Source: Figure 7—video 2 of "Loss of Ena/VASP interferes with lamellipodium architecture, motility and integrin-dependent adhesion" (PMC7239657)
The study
The authors use CRISPR/Cas9 to remove the three Ena/VASP family proteins (Evl, VASP and Mena) from mouse cell lines, put single members back, and test what they do in cell protrusion, migration and adhesion to the substrate.

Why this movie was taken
It compares two family members in focal adhesions by FRAP (fluorescence recovery after photobleaching). The cells are B16-F1 mouse melanoma cells lacking all three proteins (EVM-KO), plated on laminin. Left panel: a cell expressing EGFP-VASP; right panel: a cell expressing EGFP-Evl. The grey signal is the EGFP-tagged protein, seen by epifluorescence with a 100x objective. Selected focal adhesions, marked by white rectangles, are bleached with a 405 nm laser. Frames are 2 s apart; the printed clock, apparently min:s, runs from -00:06 to 01:20, with bleaching at 0 s. Scale bar 3 µm.

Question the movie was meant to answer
How does the fluorescence of each tagged protein in the bleached focal adhesions behave over time after bleaching, and does it differ between the two proteins?

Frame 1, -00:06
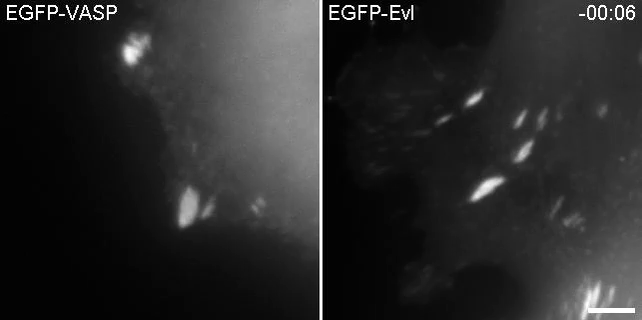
These melanoma cells grip laminin through focal adhesions, where integrins link the matrix to contractile actin bundles. Ena/VASP proteins are tetramers that promote actin filament elongation; in other work, their EVH1 domain docks onto proline-rich motifs in adhesion proteins such as zyxin and vinculin, while their EVH2 domain binds actin and forms the tetramer. Because these cells lack Evl, VASP and Mena, each tagged protein works without the other family members, so the tetramers should contain only that one.

Before bleaching, both proteins are concentrated in adhesions. VASP fills a few large plaques at the cell margin, above a diffuse haze that rises toward the cell body, probably soluble protein in thicker cytoplasm. Evl marks several slender adhesions, many sharing one oblique axis, as expected if actin bundles pull on them; fainter streaks nearer the edge may be smaller or younger adhesions. Either protein alone can therefore reach adhesions, but this steady picture cannot show whether molecules stay put or continually swap with the cytosol.

Bleaching will destroy the fluorophores in selected adhesions, so returning signal should mainly report unbleached molecules arriving and binding as bleached ones leave. Recovery must be judged against each adhesion's own starting level, since expression and adhesion size differ between the cells.

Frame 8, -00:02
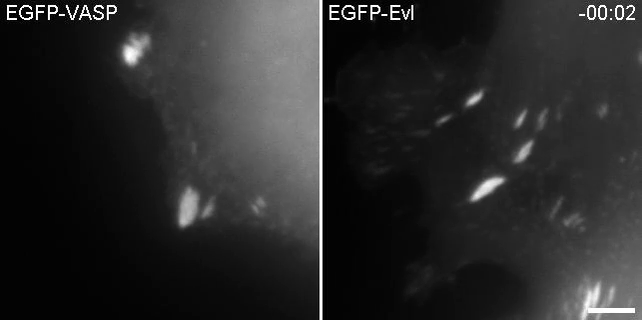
Both cells hold their adhesions steady over these four seconds: the large VASP plaques at the margin and the slender Evl adhesions keep their position, outline and approximate brightness, with no visible sliding, growth or disassembly. This fits a balance in which VASP or Evl molecules bind about as often as they leave, though a stably held population would look the same, and only the bleach can separate the two.

The steadiness matters for what follows. In other work, focal adhesions assemble and turn over across minutes, so a large change in signal within seconds of the bleach would more likely reflect exchange of tagged protein than remodelling of the adhesion itself. Imaging alone also causes no obvious fading here, so these frames give each adhesion a usable starting level.

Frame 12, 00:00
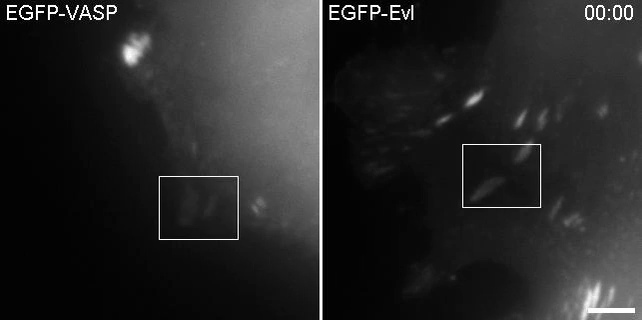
The laser has now bleached most of the EGFP in the selected adhesions, leaving a largely dark population of VASP or Evl molecules that presumably still occupy their binding sites. The marginal VASP plaque, its small neighbour and the larger of the two targeted Evl adhesions all fall to roughly 10-15% of their starting signal above the surroundings. Their outlines persist in place, so this is loss of fluorophore, not adhesion disassembly. The smaller Evl adhesion keeps more, about a third within the target, because its tip toward the cell body lies outside the bleached box.

The loss is local but not sharply so. The haze inside the box dims by about 20-30%, and several untargeted adhesions nearest the targets lose roughly a tenth to a fifth, as expected if stray light reaches them or if bleached molecules already mix through the thin margin during the pulse. Adhesions farther away stay bright, so both cells keep unbleached protein to supply replacements.

The bleach is therefore well matched between the VASP plaque and the larger Evl adhesion, and these two give the fairest comparison. The smaller Evl adhesion could refill partly from its own spared tip.

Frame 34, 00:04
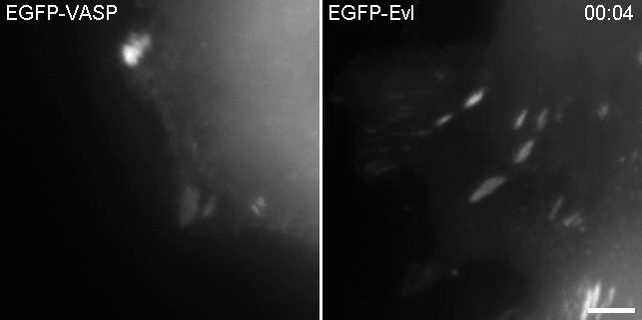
Both proteins are already being replaced in the bleached adhesions, so at least some VASP and Evl molecules stay bound for only seconds. By 4 s the VASP plaque has risen from about 11% to 27% of its starting signal, and the larger Evl adhesion, bleached to a similar depth, from about 13% to 32%. The small VASP neighbour reaches about a third. All refill in their old outlines, which fits bleached molecules leaving and bright ones taking the same sites rather than new adhesions assembling.

The Evl signal returns fairly evenly along the larger adhesion. In the VASP plaque the end toward the cell body gains roughly twice as much as the outer end. That suggests unbleached VASP arriving from the thicker cytoplasm behind it, although the steep haze there makes the difference uncertain; retrograde flow from the edge would fill the outer end first. Some early gain could also be EGFP leaving a reversible dark state, which in other work happens over seconds (PMC4169462).

The smaller Evl adhesion is brighter, but it was only partly bleached, so it does not show faster exchange. Along the thin Evl lobe's outer margin, a faint line of Evl seen before the bleach is no longer distinct, perhaps because that edge has stopped protruding.

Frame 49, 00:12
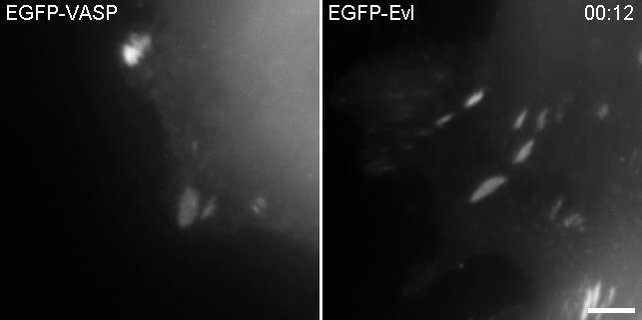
Both proteins keep exchanging at a similar pace. Between 4 and 12 s the VASP plaque climbs from about 27% to 43% of its starting signal and the larger Evl adhesion from about 32% to 44%. The small VASP neighbour gains at least as much as the plaque, reaching about 55%. A rise sustained this long is hard to explain by EGFP leaving a brief dark state, so bright molecules are probably binding as bleached ones leave. The early lead of the VASP plaque's inner end largely evens out, as expected once fresh VASP has spread through the surrounding cytoplasm.

The smaller Evl adhesion reaches about 70%, but it started near a third and was only partly bleached, so its head start should not be read as faster Evl turnover.

The large adhesions in both cells stay in place, so the scaffold outlasts the molecules cycling through it. Near the Evl cell's edge the thin lobe slowly loses area and some faint streaks inside it dim, perhaps because small adhesions there are disassembling as the margin starts to withdraw; imaging-induced fading could contribute.

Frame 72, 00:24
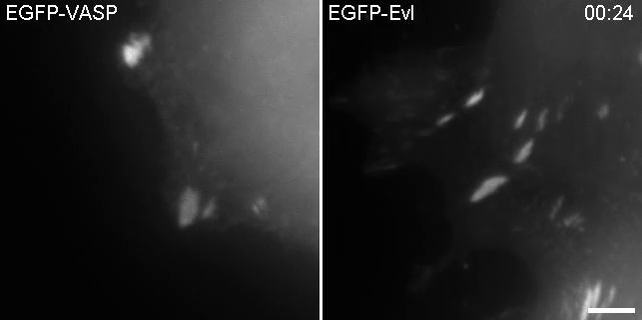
Exchange is slowing in both cells but has not stopped. Between 12 and 24 s the VASP plaque and the larger Evl adhesion each gain about another tenth of their starting signal, both reaching a little over half. The two proteins are still running almost level here. The small VASP neighbour gains less, and the smaller, partly bleached Evl adhesion has stopped rising at about 70%.

The slowing suggests that much of the rapidly exchanging VASP and Evl has been replaced. The remaining shortfall could be molecules held longer, perhaps because a tetramer can grip several EVH1 partners and actin at once. Fading and dilution by bleached molecules returning to the cytosol also lower the ceiling: the untargeted VASP plaque has itself lost about a tenth of its signal.

The large adhesions hold their place. The thin lobe of the Evl cell keeps drawing in, and the concave edge beside it moves inward by about 0.4 µm, which suggests peripheral retraction, separate from the exchange inside the established adhesions.

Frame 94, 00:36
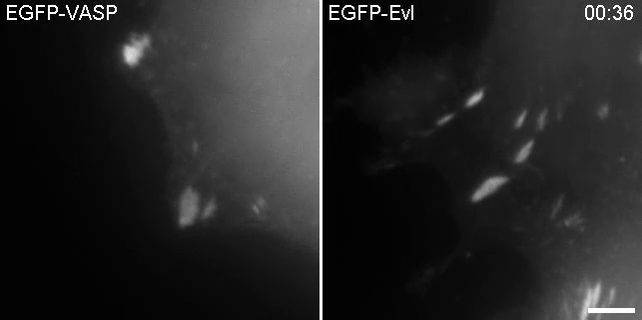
Exchange in the bleached adhesions is approaching a plateau in both cells. The VASP plaque and the larger Evl adhesion gain only about 4-5% of their starting signal between 24 and 36 s, and both now stand near 58%. This deficit is not all slowly exchanging protein. The untargeted VASP plaque was brighter from the start and has lost about 14% since the bleach, so in relative terms the gap between the two plaques is still closing. In other cell types the long-lived fraction of VASP in adhesions is small (PMC6639384). A level signal does not mean exchange has stopped: bright and dark molecules may now swap in balance.

The main change is at the Evl cell's margin. The outer part of the thin lobe retracts by up to about 1 µm, and several faint streaks inside it disappear, probably small adhesions disassembling and letting the membrane go. The lobe grows smoother and slightly brighter inside, as if it were thickening or lifting off the substrate.

The VASP cell's edge between its two large plaques becomes a crisper inward curve, as expected for a contractile margin pinned at adhesions, though a small focus change could contribute.

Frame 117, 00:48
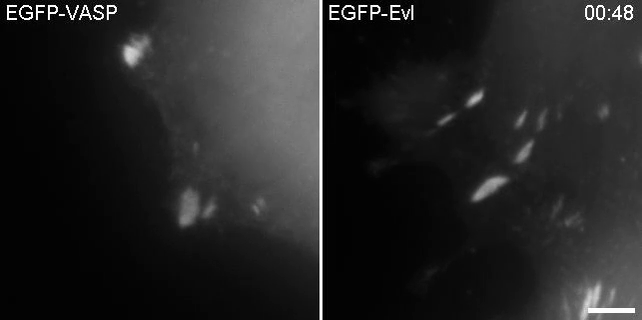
Visible recovery has almost stopped. The VASP plaque stays near 58% of its starting signal between 36 and 48 s, while its small neighbour and the larger Evl adhesion change by only a few percent. Because the untargeted VASP plaque loses about another 5% over the same 12 s, holding level while the reference fades probably means that bright VASP is still slowly replacing bleached VASP. The smaller Evl adhesion drifts slightly down, as fading alone could produce. Neither protein shows a late phase that clearly separates it from the other.

The bleached VASP plaque keeps its outline, so its plateau is not produced by growth or shrinkage. The larger Evl adhesion does change a little: its end toward the cell body has gained more than its middle and its centre has crept inward by very roughly 0.2 µm since the bleach, so some of its late gain is probably extension rather than exchange.

The Evl lobe keeps retracting by about 0.5 µm, and the faint streaks extending outward from the slender adhesions become shorter and dimmer, probably as small peripheral contacts or actin-rich folds are lost. The VASP cell's inward-curved edge stays anchored between its two large plaques.

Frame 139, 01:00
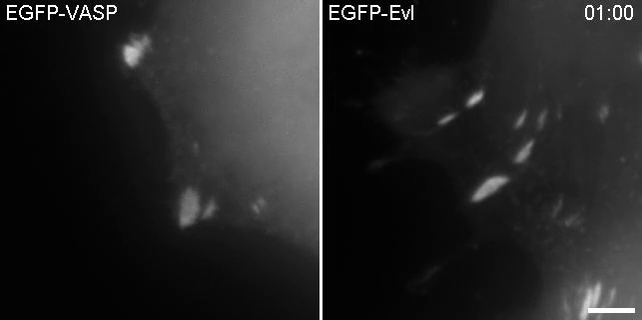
Both proteins stay near their plateau a full minute after bleaching. The VASP plaque and the larger Evl adhesion each stand at about 61-62% of their starting signal, so two similarly bleached adhesions have recovered almost equally. The untargeted VASP plaque has meanwhile faded by about a fifth, so much of the apparent VASP deficit need not be VASP still bound from before the bleach.

The clearer change is at the Evl cell's thin margin. The lobe beyond the two slender adhesions nearest that edge draws inward by about 0.5-0.8 µm and becomes more compact, and the thin tail trailing outward from the smaller adhesion shortens. The adhesions behind it hold, and the smaller one has lengthened and brightened since the start, perhaps strengthening under load as the membrane ahead of it withdraws. By contrast, small untargeted adhesions farther inside the Evl cell have lost about a third of their signal while a neighbouring edge adhesion has kept nearly all of its own, so Evl is probably leaving some adhesions as others grow. The other peripheral streaks persist as thin, faint lines, perhaps retraction fibres or narrow folds.

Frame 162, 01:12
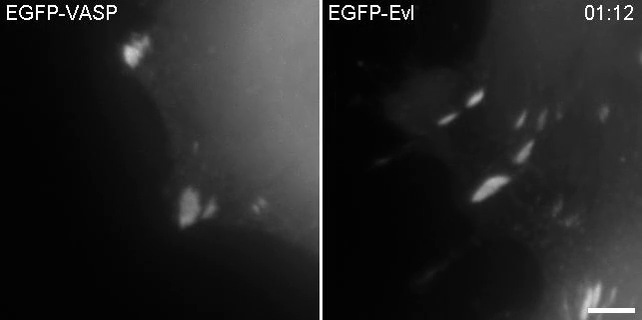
Both proteins hold their plateau. The VASP plaque and the larger Evl adhesion gain no more than about 3% of their starting signal in 12 s, while the untargeted VASP plaque continues to fade slightly. Any remaining slow exchange is therefore small over this interval, and the two proteins still look alike.

The Evl cell's thin lobe keeps retracting, its faint outer boundary drawing inward by about 0.5 µm while its curved lower rim fades within the first 8 s or so. The rim may be a fold or actin-rich edge that is flattening or losing Evl, although a slight lift out of focus would look similar. The two slender adhesions behind the lobe do not shrink, and the smaller one continues to lengthen toward the cell body, so they probably stay anchored to laminin while the weakly attached membrane ahead of them withdraws. The thin peripheral streak beside the lobe also weakens slightly, consistent with continued loss of outlying contacts or retraction fibres.

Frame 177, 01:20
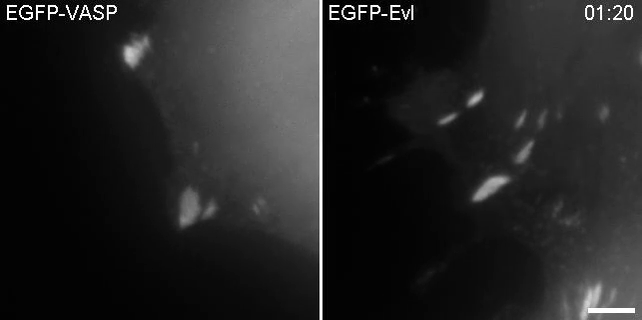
Neither protein shows further net recovery by the end of the movie. The VASP plaque and the larger Evl adhesion, bleached to similar depths, both finish at a little over 60% of their starting signal, and in both most of the gain came within about 24 s. The untargeted VASP plaque ends about a quarter dimmer than it began, so fading or slow loss explains much of the visible VASP deficit. VASP and Evl therefore behave as exchanging passengers on a longer-lived scaffold, with no clear difference between them in these cells. The smaller Evl adhesion levelled off sooner, but it was only partly bleached. One cell each cannot exclude a modest difference; that needs normalised curves from many adhesions.

The Evl cell's thin lobe barely withdraws further. A faint speck ahead of it moves inward by roughly 1 µm in 8 s, perhaps Evl on a retracting fibre, while the adhesions behind stay anchored.

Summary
Ena/VASP proteins reach focal adhesions by binding adhesion components and actin, as known from other work. Here VASP or Evl works without its relatives, and each still concentrates in adhesions (-00:06). The laser darkens the selected adhesions at 00:00 without dispersing them: the VASP plaque and the larger Evl adhesion fall to about 11-13% of their starting signal, while the smaller Evl adhesion, partly outside the bleached box, keeps more. By 00:04 both proteins are refilling the old outlines, which fits bright molecules from the cytosol replacing bleached ones as they leave. The VASP plaque and the larger Evl adhesion then climb almost together, to about 43-44% at 00:12, 53-54% at 00:24 and 58% at 00:36, and creep to just over 60% by 01:20. The untargeted VASP plaque fades by about a quarter meanwhile, so part of the remaining deficit is not slow exchange. The scaffolds outlast the molecules in them, although the larger Evl adhesion extends slightly toward the cell body. Meanwhile the edges remodel: the VASP cell's margin becomes a crisper inward curve between its two large plaques, and the Evl cell's thin lobe loses about half its area, fastest between about 00:24 and 01:06, as faint streaks within it disappear.

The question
Both proteins clearly recover, and in the two similarly bleached adhesions they do so at nearly the same pace. Over the first 40 s the half-time is about 7 s for each, with a plateau near 0.6 of the starting signal. Fitting the whole movie gives about 9-10 s for each, because both creep upward late. The smaller Evl adhesion levels off sooner (half-time about 2-3 s), but it was only partly bleached and could refill from its spared tip, so it is poor evidence for faster Evl exchange. The movie therefore gives no clear difference between VASP and Evl. It cannot exclude a modest one: there is one cell per protein, the haze and fading differ between cells, and the larger Evl adhesion grows a little during recovery. Dividing by an untargeted adhesion raises the endpoints to about 0.8 for VASP and 0.7 for Evl, but those references differ in how fast they lose signal. Curves from many fully bleached adhesions, corrected for fading, would be needed.

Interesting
1. The smaller untargeted Evl adhesion behind the withdrawing lobe grows from about 0.9 to 1.2 µm long and gains signal (-00:06 to 01:20), while small untargeted adhesions farther inside lose about 40%. The edge adhesion may be strengthening under load from the retracting margin. Confidence is moderate to high for the growth and low for the cause. Test: image Evl with paxillin and a tension sensor, with and without mild myosin inhibition.

2. The VASP cell's edge sharpens into an inward arc pinned between plaques (-00:06 to 01:20). This suggests contractile actin bridging two anchors. Confidence is moderate for the shape and low for the cause. Test: label actin and myosin II, then sever the arc with a laser and measure recoil.

3. In the VASP plaque the end toward the cell body refills ahead of the outer end at 00:02 to 00:04, and the difference largely evens out by about 00:12; the larger Evl adhesion refills evenly. This suggests that delivery of unbleached VASP through the cytosol, as well as unbinding, sets the early pace. Confidence is low to moderate, because haze is steep at that end. Test: bleach half an adhesion, or spots of different size, with faster TIRF imaging.

